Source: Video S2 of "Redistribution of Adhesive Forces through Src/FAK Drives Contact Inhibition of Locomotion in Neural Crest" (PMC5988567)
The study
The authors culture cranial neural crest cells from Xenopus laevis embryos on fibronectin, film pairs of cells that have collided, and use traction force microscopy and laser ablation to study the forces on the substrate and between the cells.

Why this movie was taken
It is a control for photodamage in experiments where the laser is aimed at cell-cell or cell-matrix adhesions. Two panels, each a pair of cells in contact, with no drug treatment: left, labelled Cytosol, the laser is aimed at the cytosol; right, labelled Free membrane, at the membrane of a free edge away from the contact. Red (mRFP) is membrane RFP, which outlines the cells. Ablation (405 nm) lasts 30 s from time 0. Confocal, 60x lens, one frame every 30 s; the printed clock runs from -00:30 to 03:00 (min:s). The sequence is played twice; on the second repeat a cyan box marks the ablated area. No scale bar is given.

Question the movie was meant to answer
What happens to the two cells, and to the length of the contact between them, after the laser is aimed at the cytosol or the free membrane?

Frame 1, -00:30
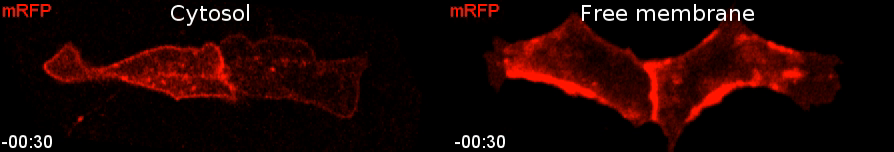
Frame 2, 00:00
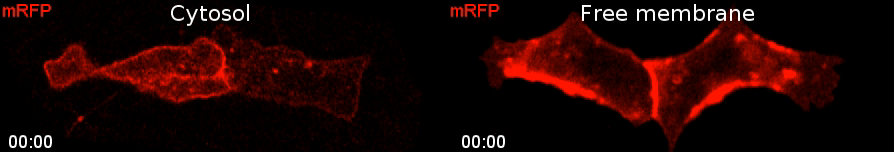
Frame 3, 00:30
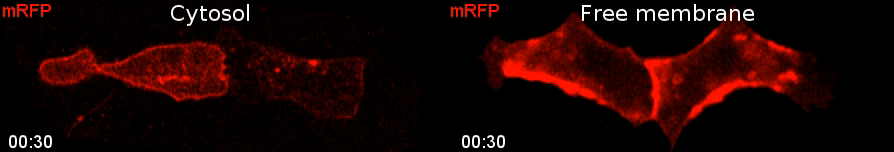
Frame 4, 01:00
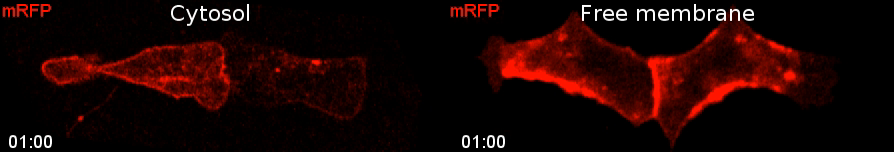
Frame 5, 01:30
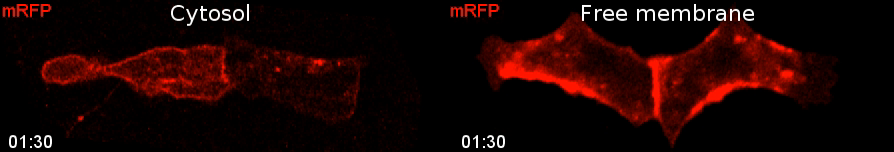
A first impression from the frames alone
An internal membrane line reaches a bright node in the contact before exposure, then ends short of it. The notes do not mention this structure. At -00:30 and 00:00 a membrane-RFP line runs along the cell axis into a thick, roughly triangular node where the contact is kinked. By 00:30 the node is gone and the line ends well inside the cell. Its end stays about there through 03:00 while the contact edge straightens. The line could be a membrane fold or ridge pulled taut by the junction, the rim of a partner process lying over or under the cell, or membrane along a cytoskeletal bundle. If it is a tension fold, its separation from the contact would mark local relaxation at the junction without the cells parting, so this control would be less inert than contact length suggests. The timing brackets the exposure, but the contact was already changing shape before it, so the cause is open. Alternatively the link only left the focal plane or was bleached.

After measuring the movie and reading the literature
Laser beside a cell contact, membrane spur vanishes
In one cell pair filmed as a control, with the laser aimed right beside the junction, the junction lost about half its membrane signal and a small inward-pointing spur disappeared between two frames; whether the laser caused the loss of the spur is untested.

No unexposed pair with a spur, no second membrane colour and no z-stack exist in the movies I viewed. So what follows is one event in one pair, and its cause is untested.

Two neural crest cells touch end to end, the left one brighter. Before exposure their contact is kinked and carries a thick node, from which a short bright spur points into the brighter cell, almost meeting a second line along that cell's axis. By 00:30 node and spur are gone, and they do not return in three minutes.

The loss is seen in the pixels. Spur prominence falls from 72-86 to 20-38, the level of the same search elsewhere in the cell. The first reader's picture of one line letting go needs correcting: the long inner line neither dims nor recoils, its end staying at x=189-196 in all eight frames. At -00:30 the stretch between it and the spur was near background, though at 00:00 a continuous line is possible. What vanished was a spur of the contact.

The "cytosol" box begins at x=231, and the contact lies at about x=225-238, so the exposed strip abuts the contact and clips its lower corner. Signal falls to a quarter just inside the box and partly recovers. Sustained dimming of the contact follows exposure beside it in 3 of 3 pairs, and in 0 of 4 pairs not exposed there, one of which had a single low frame.

An inner line also goes in Video S1's CMA panel, but its contrast over nearby null windows is small, so I count it as weak support.

My preferred reading, about even odds, is overlapping or interlocked membrane of both cells, whose partner share was bleached while the overlap flattened or withdrew. Against it: the spur is brighter than the partner's free edge, and the node and one contact measure were already falling at 00:00. A relaxing fold is possible but shows no recoil. Coincidence is possible too, since both cells bulge throughout.

Figure 1O prints this pair with the spur at 0 min and without it at 3 min; I found no mention of it. The paper's result on contact length and separation is untouched. Membrane fingers at endothelial contacts and a tense actin fibre between haemocytes are the nearest known cases.

Deciding test: two-colour membranes, z-stacks every few seconds, with exposed, mock-exposed and unexposed contacts that bear spurs.

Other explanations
1. Fold of the bright cell drawn taut by the contact, relaxing (first reader's reading), about 20%. For: spur brightness suits the bright cell; contact kinked at the node and straighter later; a continuous line is possible at 00:00. Against: the long-lived line's end does not recoil, the gap was near null at -00:30. No force or actin marker, so tension is untested.
2. Spontaneous remodelling coinciding with exposure, about 15%. For: bulges come and go at the contact and tail throughout; node area and one contact measure fall before exposure; no unexposed spur to compare. Against: loss falls in the exposure interval and is not reversed.
3. Focus shift or doming out of plane, about 10%. For: single plane, partner outline changes. Against: the long-lived line and cell outline stay sharp in the same frames.
4. Pure bleaching of an unchanged spur, about 5%. Against: bright-cell interior beside it falls about 9%, neighbouring bins recover, spur does not.

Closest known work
Nearest opened: PMC4398973 (passages): Drosophila haemocytes form an actin fibre linking colliding lamellae; cutting it at the lamella overlap causes recoil. Same: a line perpendicular to the contact between colliding cells, and a laser. Differs: actin not membrane, recoil seen; none here.
PMC13404086 (opened, passages): endothelial junctions with membrane folds and cadherin fingers extending from one cell into the next. Same: partner membrane projecting into a neighbour. Differs: cell type; no laser in the passages read.
PMC5988567 (source; passages, Figure 1, supplement text): same pair; contact length and separation only.
PMC4552721 (opened, passages): migratory neural crest protrusions collapse on contact; no laser or spur in the passages read.
Hayer et al. 2016, PMC6159904: not available, known only from a citation in a check. PMC4947187 and PMC8110786: abstracts only.
Left as new: one unremarked instance of a spur at a neural crest contact lost during exposure beside it.

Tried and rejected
Single line detaching and retracting: not supported, the inner line's end stays at x=189-196. Global bleaching or focus loss as the full cause: the long-lived line stays bright. Merely bleached spur: no recovery to 03:00. Two literature searches found nothing matching. The first measure of the S1 unexposed contact used a wrong window and gave zeros; redone in a check. mmc10 and mmc9: no comparable spur seen. S1 CMA inner line as a firm repeat: downgraded, its contrast over null windows is small. mmc9 (exposed on the contact) was judged by eye only.

